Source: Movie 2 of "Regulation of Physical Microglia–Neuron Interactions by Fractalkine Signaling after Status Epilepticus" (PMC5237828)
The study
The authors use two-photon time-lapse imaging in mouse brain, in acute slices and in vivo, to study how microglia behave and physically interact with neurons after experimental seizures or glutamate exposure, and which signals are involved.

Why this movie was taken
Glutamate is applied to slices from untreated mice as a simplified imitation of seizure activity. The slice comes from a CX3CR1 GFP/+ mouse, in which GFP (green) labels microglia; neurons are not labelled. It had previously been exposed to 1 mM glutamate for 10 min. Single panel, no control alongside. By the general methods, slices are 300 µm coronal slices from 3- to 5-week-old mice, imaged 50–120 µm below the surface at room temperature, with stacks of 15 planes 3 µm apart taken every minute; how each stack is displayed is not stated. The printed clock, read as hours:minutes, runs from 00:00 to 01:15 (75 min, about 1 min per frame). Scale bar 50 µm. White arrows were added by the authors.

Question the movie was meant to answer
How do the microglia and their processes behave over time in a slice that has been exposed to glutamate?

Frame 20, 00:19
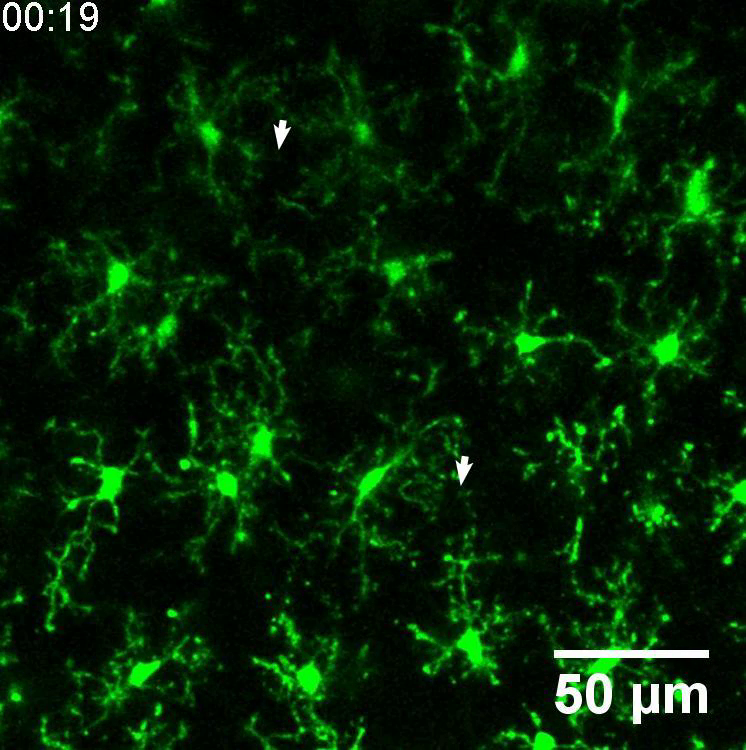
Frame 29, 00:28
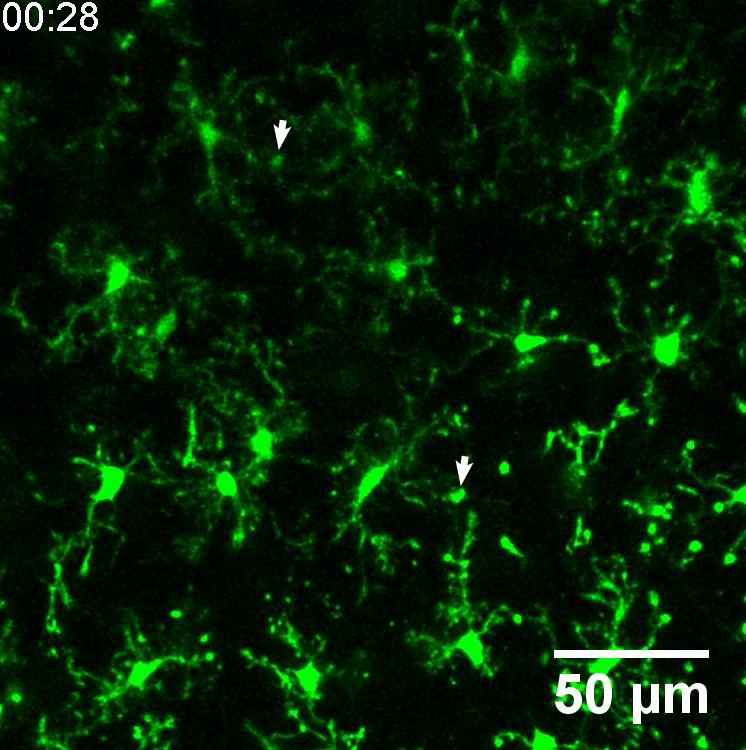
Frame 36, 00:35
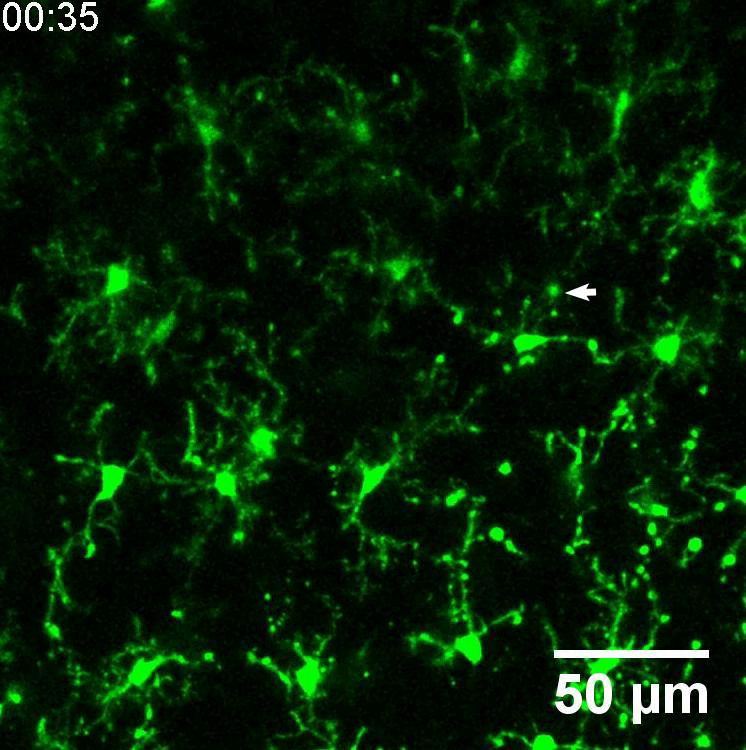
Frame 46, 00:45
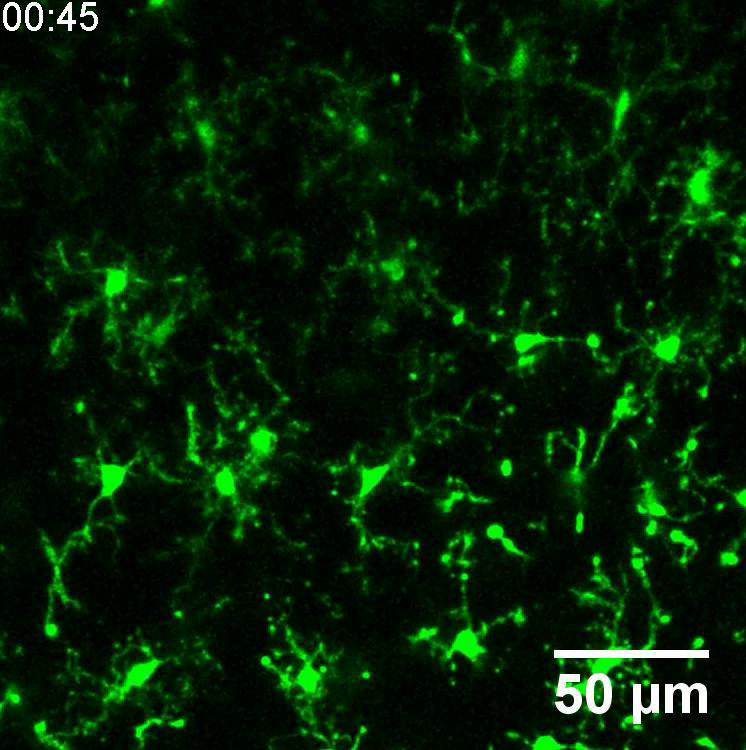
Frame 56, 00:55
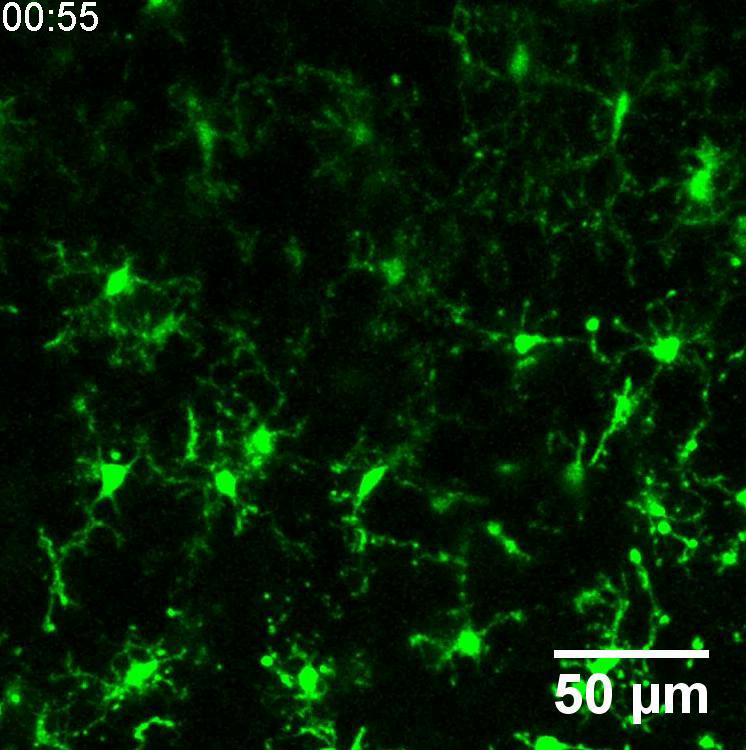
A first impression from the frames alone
One convergence does not dissolve but matures into a lasting, branching process ending. Seen: fine processes fan in at 00:19-00:22 and a compact knot stands by 00:23. It elongates by about 00:30, sprouts side branches by 00:45, appears joined to the elongated microglia by about 00:52, and is still there at 01:15. The upper knot lasts about five minutes and the one above the straight-armed cell about nine. Inference: a convergence may have two fates, a brief visit that disperses, or conversion of one participant's tip into a stable ending while the other (the ascending branch below) withdraws. That would be winner-takes-all between two cells rather than a shared structure. The persistence could reflect a target still releasing a cue, adhesion to a damaged dendrite, or engulfment.

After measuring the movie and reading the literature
One microglial meeting point outlasts its expected brief life
After glutamate, fine branches of brain immune cells gathered at three followed spots; one of the three clumps grew and stayed for at least 52 minutes while two faded within about ten, but seven other compact bodies in the same movie also lasted over half an hour, so a special fate is not shown.

First, what could not be tested: neurons are unlabelled, all microglia share one colour, and only projections exist, so cause, target and ownership of the knot remain unknown.

After glutamate, microglial processes gather at the lower arrow, between an elongated microglia and one below it. Fine tips arrive in frames 19-23 and a compact knot stands from frame 24. It is tracked to the last frame apart from a short blur at frames 55-57, grows from about 10 to 28 um2, and carries arms from about frames 32-40. It is 1 of 3 arrowed sites with enough follow-up; the other two fade, one in 3-5 min, the other in about 9 min with a dim remnant. The reader's observation is right, though the arms and the thin line to the elongated cell come earlier than stated.

Does one cell win? The lower cell's branch comes up to the knot, is linked in projection most strongly in frames 35-38, then retreats about 20 um. From frame 45 that path is at background, while a thin path to the elongated cell remains. This fits a handover, in one event. Against it: the lower link was at first the stronger, the upper strand is dim and falls at times to 20, no matched control path was measured, and the lower cell loses other branches too.

Is it a special fate? Not shown. Of 47 compact bodies newly appearing in frames 18-40, 8 lasted over 30 min: the knot and seven others, six of them also lower right. A tailed neighbour sprouts arms late. Yet 39 of 47 did not last, the fixed threshold favours the brighter region, and the third knot faded beside bulbs that stayed, so location alone does not decide.

Elsewhere, one seizure-movie knot leaves beads about 48 min later and another opens into branched processes; an IL-1beta knot remains at least 28 min but grows diffuse; the one in the dendrite movie disperses in about 10-15 min. Among these few sites lifetimes look graded, not split in two.

The paper calls the aggregations transient, shows their completion and plots a duration of about 5 min. In the passages and the four figures opened, later fate is not described; Figs 4 and 6-9 were not opened. Hour-long microglial contacts are known after synaptic photodamage, and axon wrapping after excess firing. What is left is a modest new case: one growing, lasting convergence after glutamate.

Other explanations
(1) Distinct stable fate with one cell taking over (reader's view): about 0.2. For: lower link lost by frame 45 while the upper link stays; persistence differs from neighbours at the third site. Against: handover is 1 event of 1 tested; the upper strand is dim; the lower cell loses other fine branches too; lifetimes of the sites inspected look graded (about 3, 9, 10-15, then at least 28, about 48 and at least 52 min, plus one opening into a network), not two groups, though the number is too small to test. (2) Lasting attachment to, or wrapping of, a damaged neurite, or engulfment: about 0.2, and could be the cause behind the main explanation. For: prolonged contacts are known after damage; Movie 3 shows a convergence on a dendrite. Against: that one dispersed, and no neuron is labelled in Movie 2. (3) Another object entering the projected spot, or a depth artefact: about 0.05. Against: outline continuous at one-minute steps before and after the blur. (4) Process tip of a cell lying outside the imaged depth: about 0.05; not excluded without stacks.

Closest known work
Nearest opened: PMC7470825 (passages): microglial contacts with spines and boutons last about 50-70 min after photodamage versus about 21-24 min at baseline, said to match ischaemia values of Wake 2009 (not opened). Same hour-long scale; differs in trigger, in vivo setting and single contacts, not a multi-process knot. PMC5237828 (source; passages): same event type, called transient; persistence and branching not found. PMC4916329 (passages): after excess firing, processes migrate to and wrap swollen axons, driven by ATP; same slice and excitotoxic context, but axons, and no two-cell handover in the passages read. PMC5015055 (opening of abstract only): LTP prolongs contacts with spines. The earlier calcium-reduction MPC paper (Eyo 2015) did not come up in the searches and was not read. What is left as new: one glutamate-induced convergence that grows and branches for at least 52 min.

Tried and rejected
Drift, focus dips and saturation as the cause: rejected for persistence; saturation prevents brightness claims. Fixed-window peak intensity as a lifetime measure in other movies: unreliable where other processes enter the window, so used only with viewing, at three sites; the other arrowed sites in Movies 1, 4 and 5 were not viewed closely. First tip-tracking script returned almost nothing; its replacement jumps to about 600-620 in some frames and cannot go above y508, so frames 31-39 are floor values. Path bottleneck has no matched dark-path control. A two-group split of lifetimes was looked for and not seen, with too few events to exclude it.

